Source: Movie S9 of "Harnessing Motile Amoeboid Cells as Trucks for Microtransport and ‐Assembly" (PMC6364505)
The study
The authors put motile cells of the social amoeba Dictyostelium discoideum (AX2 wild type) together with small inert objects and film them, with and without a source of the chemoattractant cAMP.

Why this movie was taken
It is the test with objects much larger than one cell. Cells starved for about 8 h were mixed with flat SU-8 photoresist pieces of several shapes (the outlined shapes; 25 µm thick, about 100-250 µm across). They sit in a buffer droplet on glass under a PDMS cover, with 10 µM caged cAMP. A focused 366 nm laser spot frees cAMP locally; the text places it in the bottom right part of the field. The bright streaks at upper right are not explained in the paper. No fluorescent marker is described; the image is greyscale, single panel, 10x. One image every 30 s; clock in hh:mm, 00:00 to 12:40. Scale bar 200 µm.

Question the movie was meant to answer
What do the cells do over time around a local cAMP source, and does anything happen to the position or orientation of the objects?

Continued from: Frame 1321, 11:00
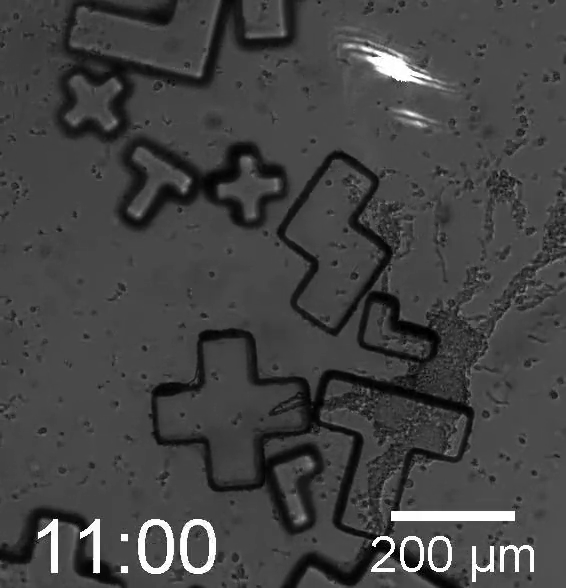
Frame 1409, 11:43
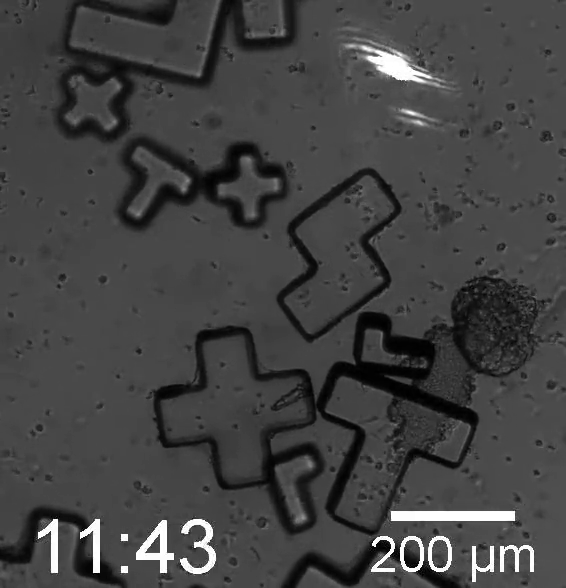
The amoebae have built a multicellular mound, which now travels as a unit. A dense, probably multilayered aggregate enters from the open side along the thick stream by 11:07-11:15, rounds up to about 140-150 µm and absorbs or overruns the streams by 11:30. It slows as it meets the flat carpet beside the T. It appears close to where the thick cord left the field about an hour earlier, which strengthens the case that a centre lay outside view there. Shared cAMP signalling and cell-cell adhesion probably draw mound and carpet together; whether the laser attracts either is unresolved.

Cells leave the T's left bar arm and then its stem, gathering near the carpet, while the plate turns about 7° clockwise. The Z turns 15-18° clockwise, mainly between 11:07 and 11:22, as a cell cluster moves down its right edge and away, giving the expected torque if those cells dragged that side. The small L shifts about 30 µm against the T, its thickened edge suggesting another tilt; the turning Z may have pushed it.

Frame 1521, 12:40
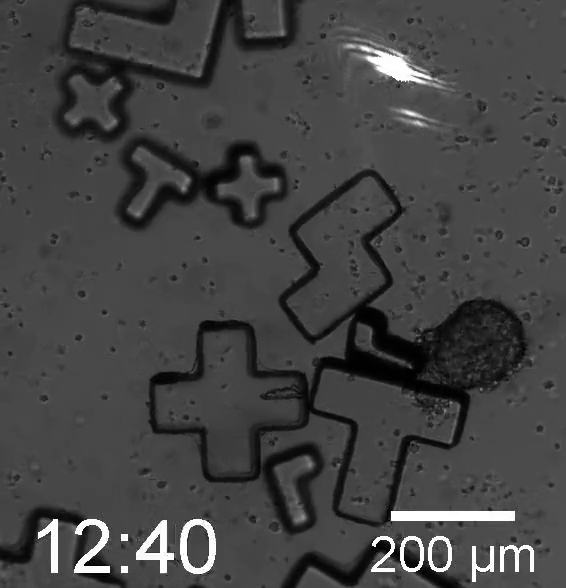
The amoebae finish the movie condensing into one tight mound. The carpet under or on the T steadily withdraws from the plate, leaving a small patch in the bar by 12:40, while the mound creeps about 35-40 µm toward it and becomes smoother and darker. Its outline hardly widens, so incoming cells probably pile up in depth, held by adhesion and shared cAMP signalling. This supports the earlier idea that mound and carpet attract each other.

The retreating cells probably drag the T: its loaded bar end swings about 35 µm toward the mound, turning the plate 7-8° counterclockwise. The cross turns about 10° clockwise between 12:00 and 12:18, as meshed contact with the T would produce, then drifts back by several degrees. The small L turns about 15° clockwise in two steps, around 11:54-12:03 and after 12:30; its thick edge again suggests tilting as T and mound crowd it. The sparsely populated Z barely moves.

Cells thus clearly seem able to shift and turn these plates, but the mound lies only roughly toward the laser and may be its own cAMP source, so guidance by released cAMP remains unproven.

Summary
Starved Dictyostelium amoebae crawl by actin-driven protrusion and myosin contraction. They probably coordinate through cAMP relay and cell-cell adhesion, and their unbalanced grip drives the plates. Until about 06:00, cells form reversible clumps while mobile plates mostly jostle, turning and reversing (04:43). From about 06:07, the mobile plates begin to travel in broadly the same direction; by 07:06 all four share a heading as cells elongate into short files. Streams appear at 07:57-08:01, build a dense mass by 08:16, and dissolve by 08:36, leaving a carpet at the T's stem (08:55). The T advances with this carpet until about 09:15, then swings onto a new course toward the open side as cells stream back into its bar (09:42-10:10). A mound about 140-150 µm wide enters at 11:07-11:15, close to where the cells' thick cord had left the field. By 12:40 it is darker and tighter, and the withdrawing carpet has turned the T with it. Most visible cells have left the other plates and surrounding glass.

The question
The movie answers this partly. The objects clearly change position and orientation: between 00:00 and 12:40 the Z travels about 260 µm and the large cross, T and small L roughly 190-220 µm. The cross turns about 50° clockwise and the T about 30° counterclockwise. Stationary blurred plates exclude field drift, and the T's change of course with its cells (09:42-10:10) favours traction over steady flow. Cells progress from scattered through streams (08:01) to one mound (12:40). Guidance by released cAMP remains unproven. Plates move broadly toward the lower right (06:07-09:15), but the mound ends beside the T's bar, no laser spot is visible in the region described, and no unlit control is shown. The study's micropipette movie shows what clear guidance looks like: there cells stream radially to a visible cAMP tip, form a mound on it, and several plates end up gathered against it.

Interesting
Polarity comes in bursts: cells elongate and stream (07:27-07:34, 08:01, after 09:00), with dispersal between. These visible bursts are about 30-60 min apart, whereas aggregation-stage cAMP waves elsewhere repeat every 2-8 min (PMC6478855), so one burst need not be one wave. Intermittent relay, adaptation or fluctuating uncaging could cause this. I am confident of the switching, not its cause. A FRET cAMP reporter would test it, as would relay-deficient acaA-null cells, which fail to aggregate alone although ACA is not required for chemotaxis (PMC3316131).

Plate motion often tracks cell cover: the packed T advances while the emptied Z stalls (08:55-09:24). However, the nearly empty cross turns too, probably through contact, and the sparse Z later moves. I am moderately sure that cells at the plate's face carry it, but edge cells may help: the small L swings just as cells wrap its arm tip (10:30-10:36). Confocal imaging of labelled cells and traction-force microscopy could separate carrying from pushing or dragging.

Cells largely abandon the T as the mound condenses (11:43-12:40). Cell-cell adhesion and chemotaxis may then outcompete plate adhesion, eventually ending transport. The withdrawal is clear; the mechanism is a guess. Cells lacking SibA or talin A, which attach less to glass (PMC9197732), or plates with altered coatings would test the plate side. Cells lacking tgrC1 would test the mound side less cleanly, since they arrest as loose aggregates and also have differentiation defects (PMC4404348).

